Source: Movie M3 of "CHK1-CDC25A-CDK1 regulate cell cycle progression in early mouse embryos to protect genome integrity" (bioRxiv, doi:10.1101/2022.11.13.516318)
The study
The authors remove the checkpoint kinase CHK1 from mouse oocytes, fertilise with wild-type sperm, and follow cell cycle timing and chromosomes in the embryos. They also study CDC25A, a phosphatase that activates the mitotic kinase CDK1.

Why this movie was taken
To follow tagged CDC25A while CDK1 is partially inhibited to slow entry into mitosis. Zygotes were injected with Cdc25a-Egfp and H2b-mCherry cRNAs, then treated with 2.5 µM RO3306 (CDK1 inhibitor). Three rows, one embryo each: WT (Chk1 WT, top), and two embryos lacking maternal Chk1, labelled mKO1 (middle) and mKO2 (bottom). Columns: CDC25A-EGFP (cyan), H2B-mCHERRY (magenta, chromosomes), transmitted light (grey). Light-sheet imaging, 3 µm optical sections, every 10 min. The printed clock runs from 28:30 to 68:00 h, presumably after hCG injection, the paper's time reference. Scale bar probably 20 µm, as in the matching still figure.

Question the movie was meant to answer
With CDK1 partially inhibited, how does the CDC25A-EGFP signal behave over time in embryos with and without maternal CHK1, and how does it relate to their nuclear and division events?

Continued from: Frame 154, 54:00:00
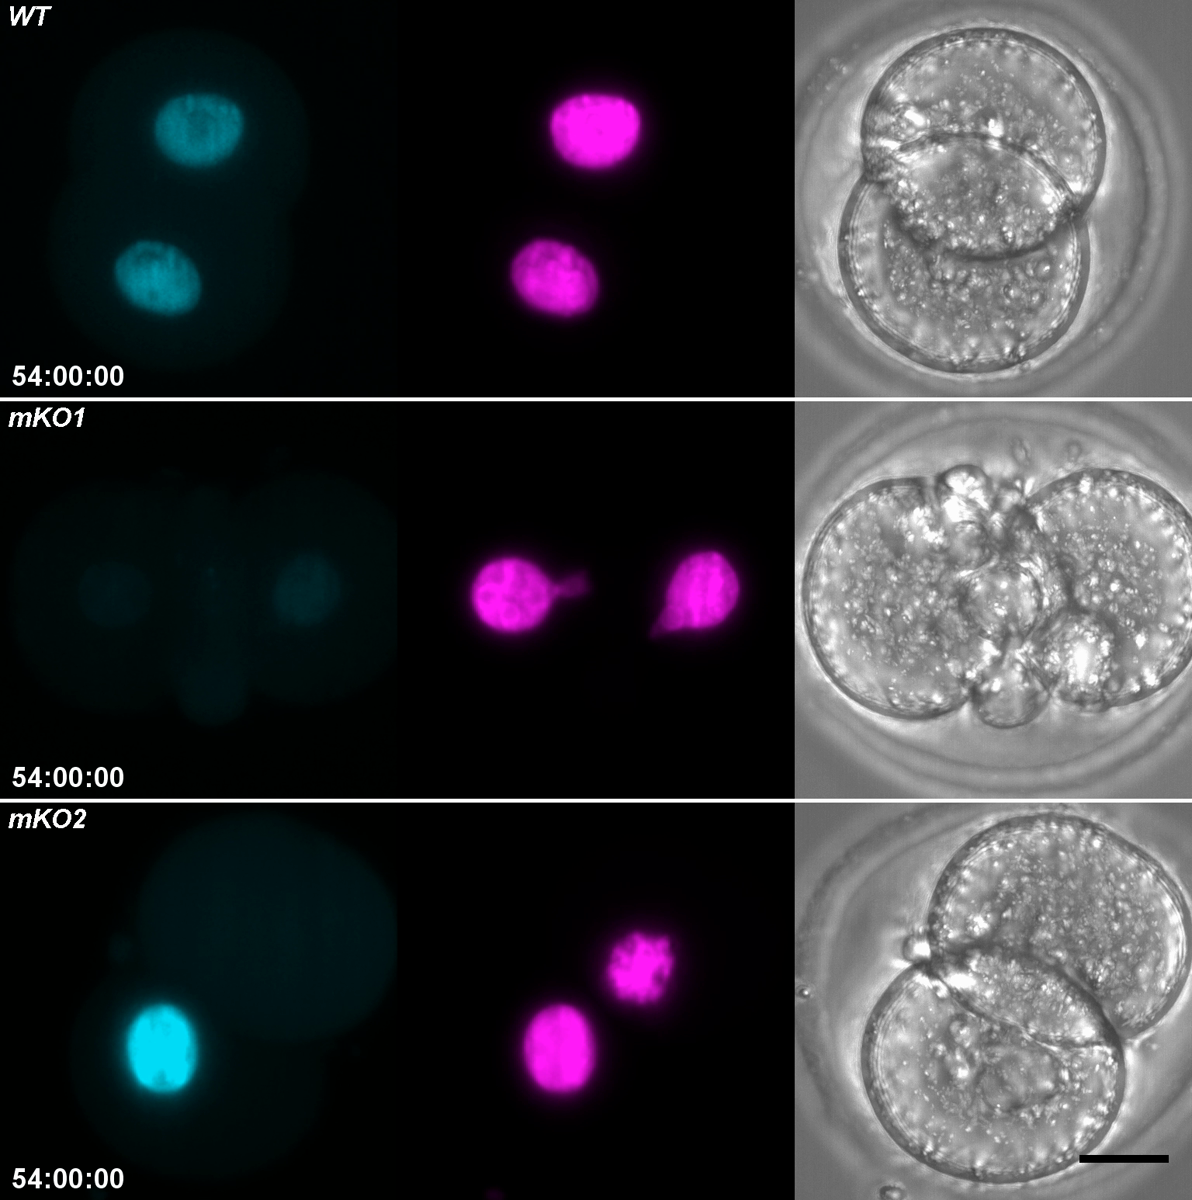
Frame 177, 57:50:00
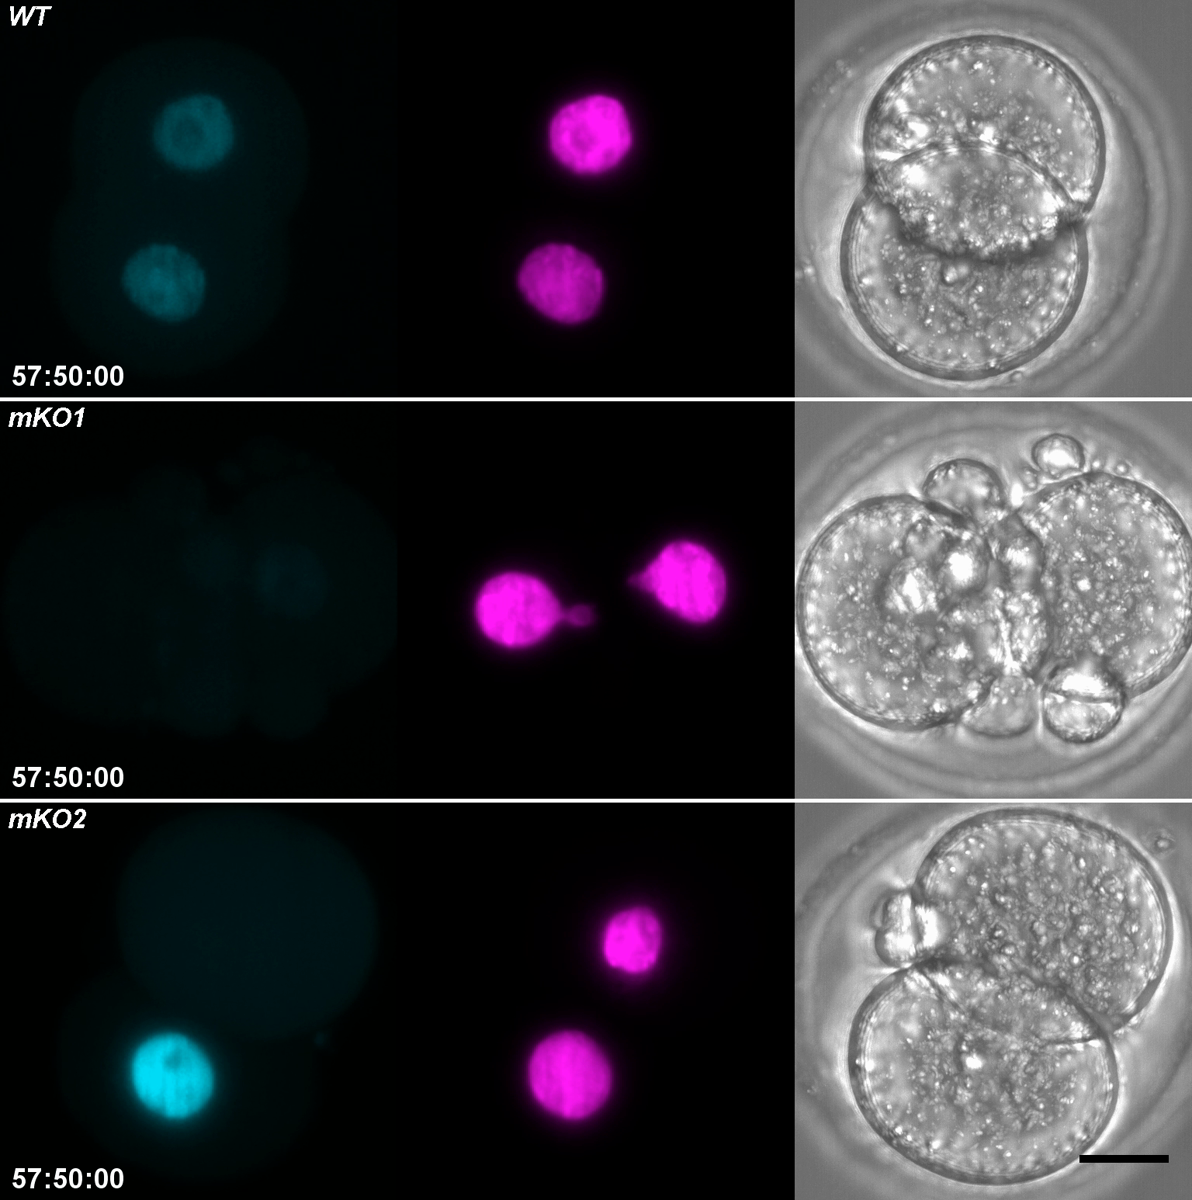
The mKO2 blastomere still in mitosis, now for more than 11 h, is compacting its chromosomes without separating them. The spiky rosette becomes irregular by 55:50, draws together by 56:30 and is a smooth, rounded mass by 57:10-57:50. Chromosome clumping before slippage is possible, since smoothing also preceded its partner's exit. CDC25A is still diffuse, however, so an import-competent nucleus has not reformed; a collapsing spindle or a dying cell could look similar. Its partner's nucleus widens and rounds, still rich in CDC25A, with a round gap probably marking a nucleolus precursor body; its average signal dips slightly from about 57:00.

mKO1's nuclei lose nearly all remaining CDC25A: the beaded one fades into the haze by about 55:00, while its partner keeps a faint excess. Because the cytoplasmic haze does not rise, and weakens slightly, net turnover fits better than export alone. Both nuclei stay full-sized without condensing, so the patchy H2B I noted was probably not early mitosis.

WT nuclei also dim steadily, still in interphase. The upper one now shows a gap in both CDC25A and H2B, suggesting a nucleolus precursor body no longer rich in tagged histone.

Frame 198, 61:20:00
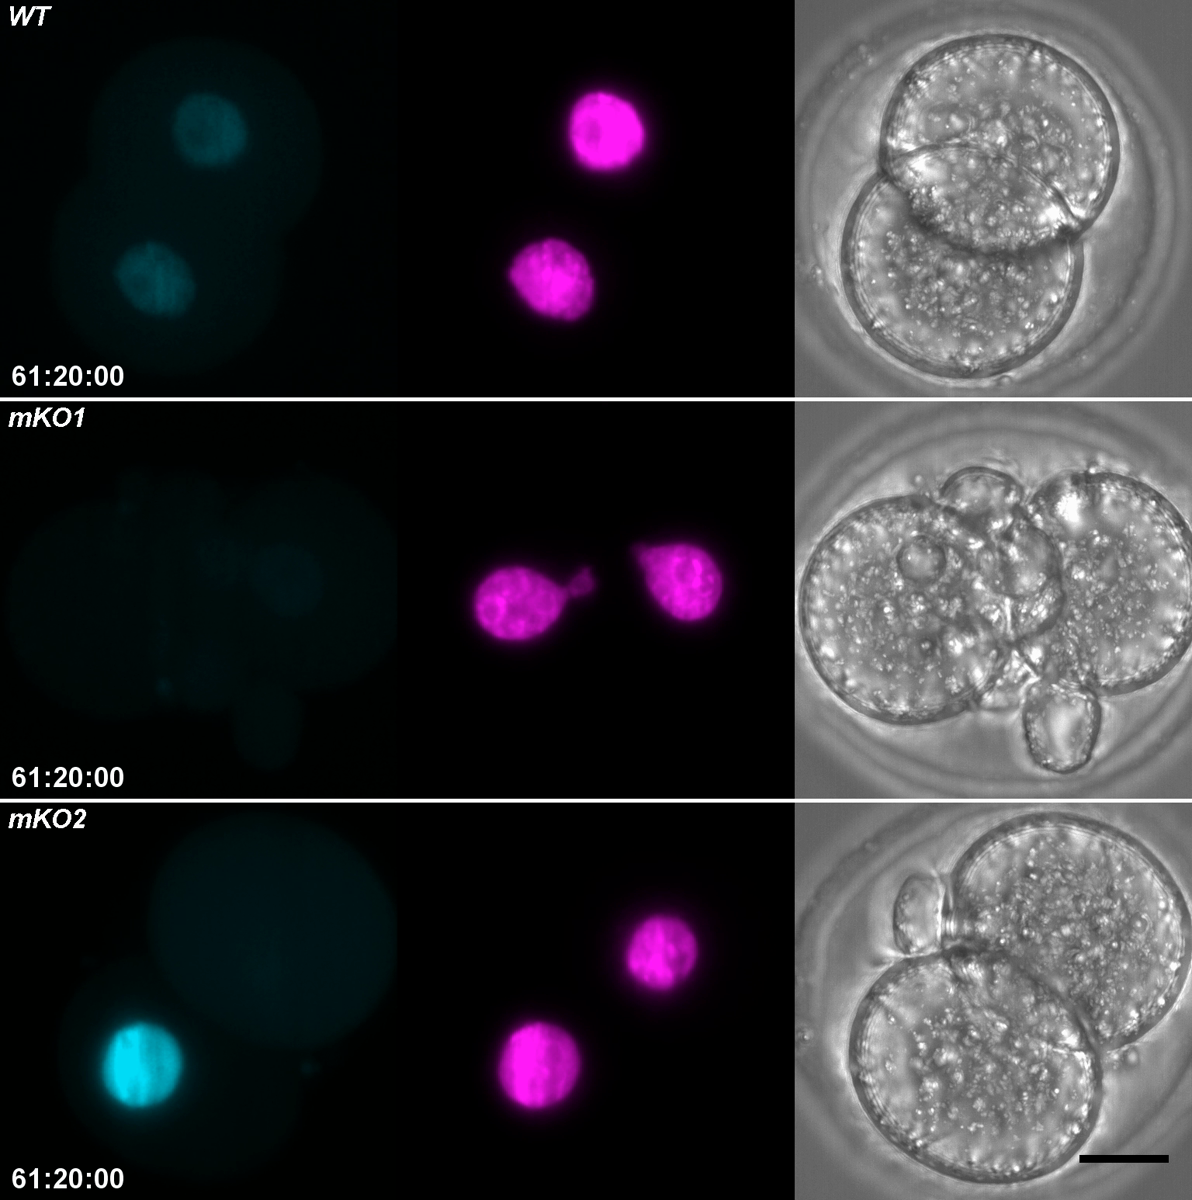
The mKO2 blastomere that had been in mitosis is now decondensing its chromatin without dividing. Its smooth mass widens gradually from about 14 to 16 µm and gains darker gaps by 61:20, with no second chromatin set or furrow. From about 59:20 a faint CDC25A excess also appears over the mass, reaching about a tenth above the surrounding cytoplasm by 60:20-61:20. Decondensation with some nuclear uptake supports slippage over further clumping or a dying cell. The uptake is far weaker than its partner's, which refilled within about an hour, so the envelope may be incomplete or import slow after more than 11 h in mitosis. The partner's own nuclear CDC25A is still strong but slightly lower.

In mKO1, H2B becomes reticulate and rings round gaps, probably chromatin around nucleolus precursor bodies that no longer hold much surplus histone. H2B brightness fluctuates, so display saturation may have hidden this pattern earlier. The nuclei stay full-sized, with beak and bead attached, and CDC25A almost absent, so this is not clear mitotic entry.

WT nuclei lose a little more CDC25A and the lower one becomes angular, but neither condenses. The WT has now spent about 26 h in two-cell interphase, consistent with a sustained block or poor progression under RO3306.

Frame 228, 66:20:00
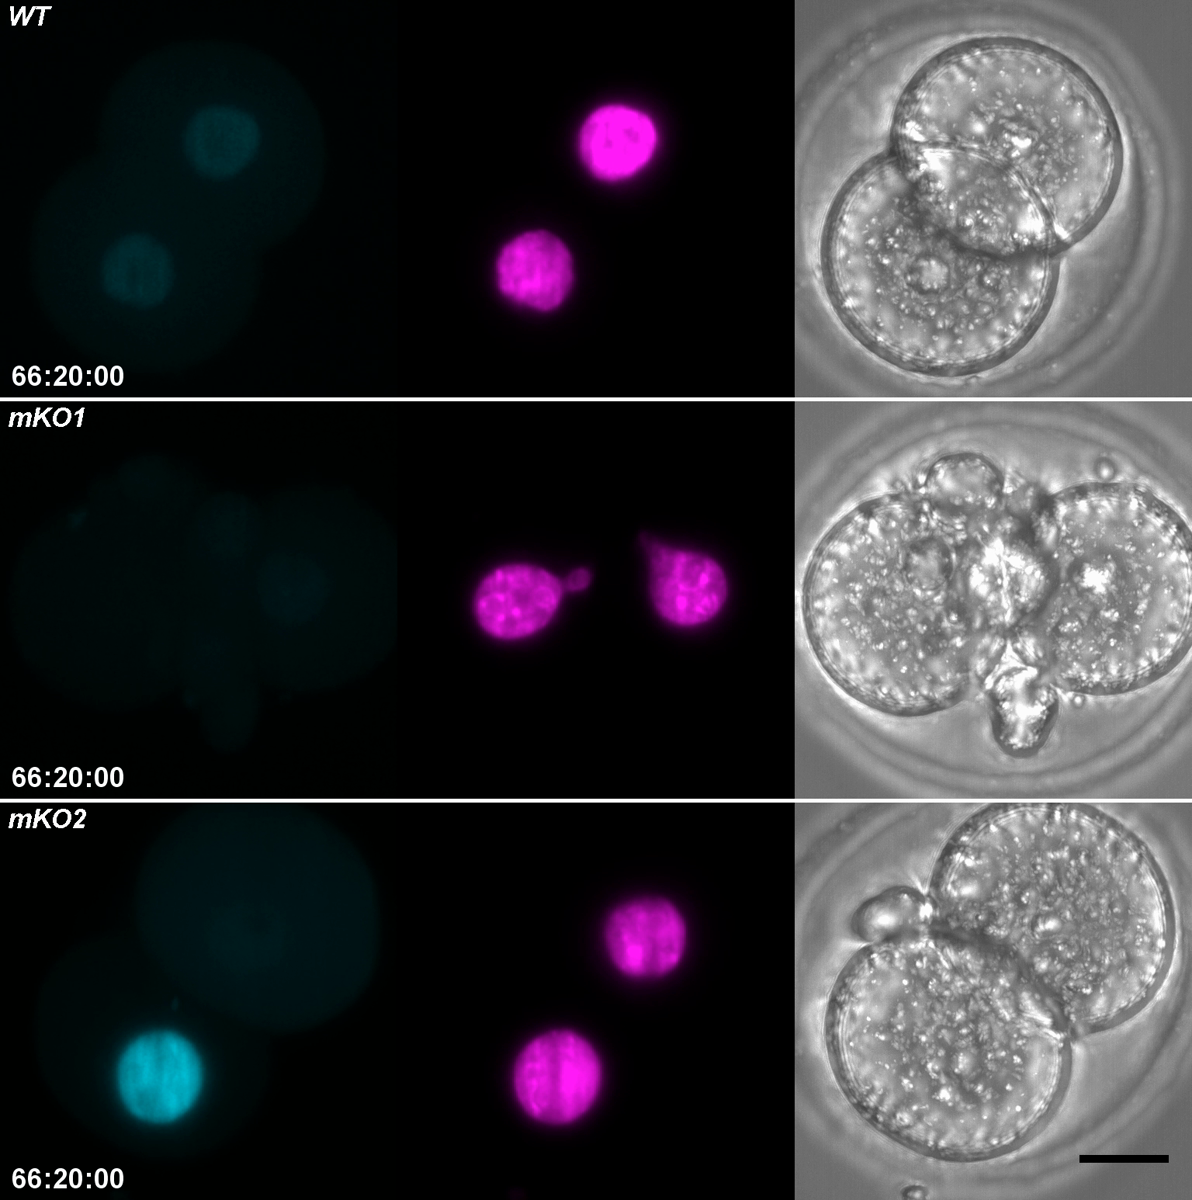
The later-exiting mKO2 blastomere has rebuilt a nucleus without dividing: its single chromatin mass widens gradually from about 16 to 17.5 µm and becomes smoothly round, with no second set or furrow. CDC25A now marks the nucleus, weakly but clearly. Its signal rises to about a fifth above the surrounding cytoplasm by 65:20, keeps within the chromatin area and leaves a round gap that probably marks a nucleolus precursor body. An envelope able to retain CDC25A has therefore reformed, which supports slippage over dying chromatin. Cytoplasmic haze hardly falls, so import or retention is still weak rather than protein lacking.

Its partner's CDC25A drops below the display ceiling by about 63:00, then changes slowly. The nucleus swells from about 18.5 to 20 µm, so dilution could explain some of this decline; turnover is also possible.

mKO1's H2B gathers into more distinct foci, probably heterochromatin, but its full-sized nuclei do not enter mitosis. One cell fragment in its cleft shrinks and turns refractile, suggesting degeneration.

The lower WT nucleus rounds again, so its angularity was transient. WT CDC25A fades only slightly further, and neither nucleus condenses.

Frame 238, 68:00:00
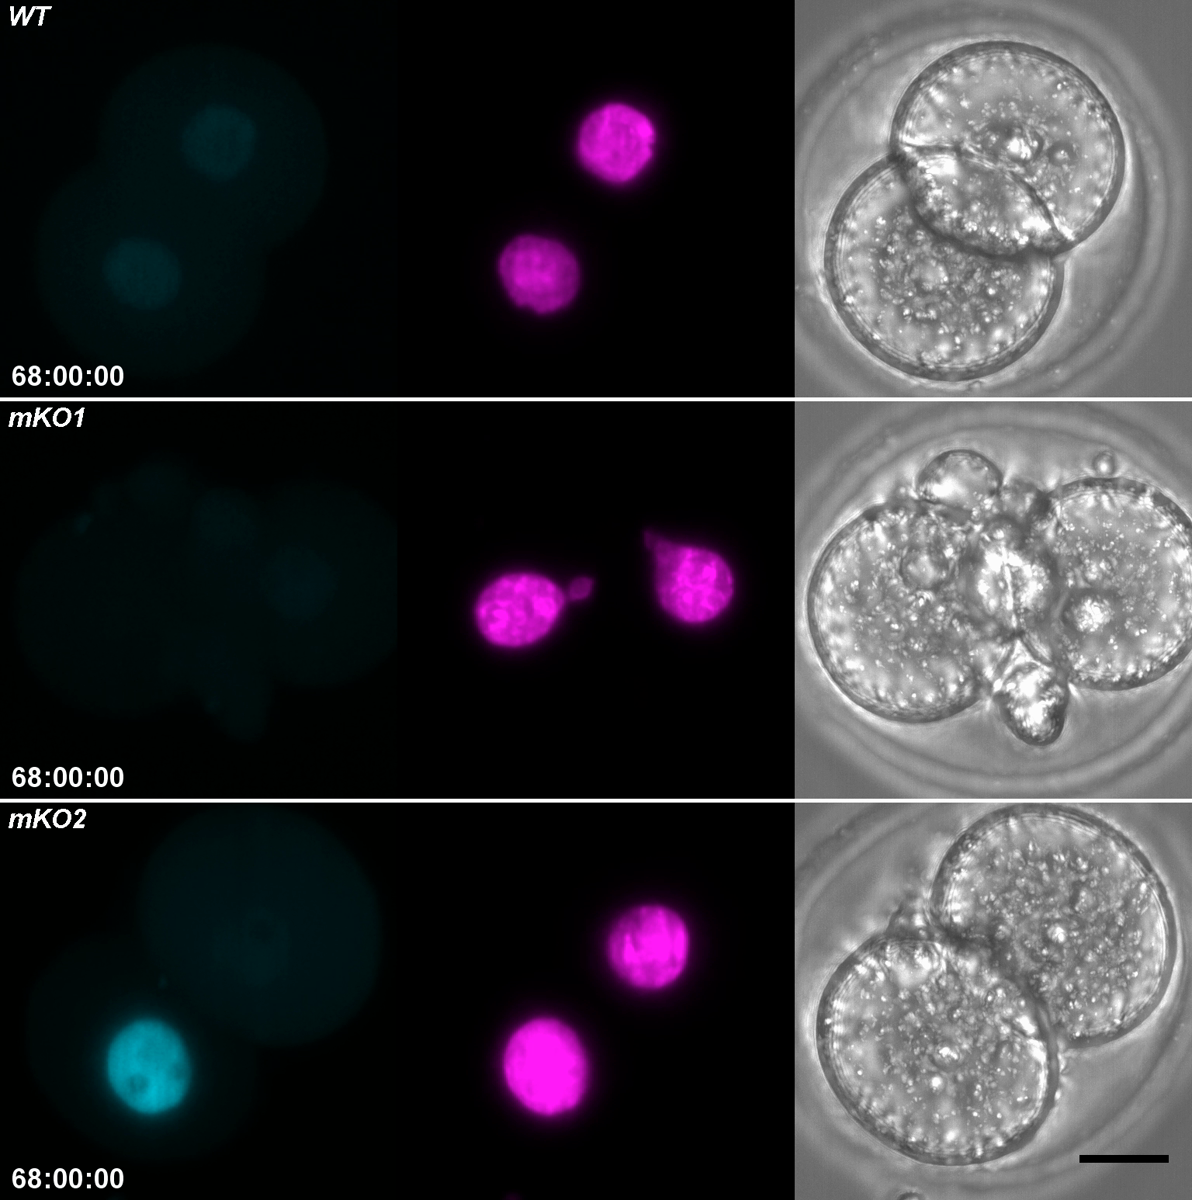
The embryos end the movie in interphase-like states, each still with two main cells, whereas untreated mouse embryos at this age typically have four to eight. This fits lasting CDK1 restraint, although poor health may contribute, especially in mKO1.

The later-exiting mKO2 nucleus stays near 18 µm, so its swelling has levelled off. Gaps in its H2B suggest interphase-like organisation, and it keeps its weak CDC25A excess, about a fifth above the cytoplasm around a clear round gap, without filling as its partner did. That partner remains CDC25A-rich but continues to fade a little, and a round gap in its signal, clear by 68:00, probably marks a nucleolus precursor body brought into view as the embryo turned. WT nuclei keep only weak CDC25A and mKO1 almost none; mKO1's beak and bead persist.

Across the movie, CDC25A abundance did not predict division. Nuclear CDC25A fell in a graded way around every mitotic entry, alongside early condensation in all three zygotes and ahead of visible condensation in mKO2's second cycle, so relocation tracks entry better than level. Both mKO zygotes entered first mitosis before the WT, but three embryos cannot establish a CHK1 effect.

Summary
CDC25A activates CDK1 by removing inhibitory phosphates, and RO3306 weakens CDK1 itself. All three zygotes began in interphase with CDC25A-EGFP concentrated in both pronuclei. Pronuclear CDC25A then drained over about 20-40 min as chromatin began to condense, becoming even through the cell at 31:30 in mKO2, 32:00 in mKO1 and 33:00 in WT. Chromosomes separated by 34:10 in mKO2, 34:50 in mKO1 (trailing stretched chromatin) and 35:20 in WT. CDC25A then re-entered the daughter nuclei, showing that nuclear import had resumed.

WT and mKO1 stayed in two-cell interphase to 68:00 while their nuclear CDC25A faded, almost completely in mKO1. Only mKO2 entered a second mitosis. Its blastomeres lost nuclear CDC25A at 45:10-46:10 and 47:10-48:10, and their chromatin compacted by 46:30 and 48:40. The second to enter reformed a single CDC25A-rich nucleus after about 2.5 h. The first stayed condensed for more than 11 h, then decondensed without dividing and regained only a weak nuclear CDC25A signal. Both probably slipped out of mitosis, so every embryo ended with two main cells.

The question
The movie answers partly. CDC25A is nuclear in interphase, diffuse in mitosis and nuclear again afterwards, with or without maternal CHK1. It leaves still-intact nuclei in a graded way before it becomes even: in the zygotes as H2B turns patchy (31:20, 31:50, 32:50), and in mKO2's second cycle while nuclei are full-sized (45:50) and H2B is still smooth (47:30), as cytoplasmic signal rises. Relocation therefore begins before full envelope breakdown, but whether it triggers CDK1 or follows early CDK1 activity is open.

High nuclear CDC25A did not force division (WT, 41:00). Both mKOs entered first mitosis earlier, by 1-1.5 h, yet mKO1 skipped the second. One embryo per row, unequal starting signal and display saturation prevent a genotype conclusion.

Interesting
1. The mKO2 blastomeres differ after mitosis: one nucleus refills with CDC25A within about an hour (51:00-52:10), while the other, after more than 11 h in mitosis, gains only about a fifth over its cytoplasm by 65:20, despite decondensing. Prolonged mitosis may impair envelope repair or import. The difference is clear; the cause is speculative. Co-express an NLS reporter and a lamin marker, and vary mitotic duration with nocodazole.

2. WT nuclei hold CDC25A at the display ceiling for over 4 h after mitosis. In another movie of this study, of an embryo without maternal CDC25A and not labelled as CDK1-inhibited, the tagged protein is nearly gone by then, and in HeLa cells its half-life is about 18 min (PMC9986519). CDK1 inhibition may prolong it, but cRNA dose could too. The later fading is faster in WT and mKO1 than in the early-exiting mKO2 nucleus, so turnover may depend on cell state. Photoconvert tagged CDC25A, then compare decay with and without RO3306 or a proteasome inhibitor.

3. mKO1's stretched chromatin becomes a nuclear beak and bead that persist from about 36:00 to 68:00. Incomplete replication or unrepaired damage is possible. I am confident of the extensions but not of a CHK1 link, since mKO2 lacks them. Stain γH2AX and lamin, and score bridges in many embryos with and without RO3306.

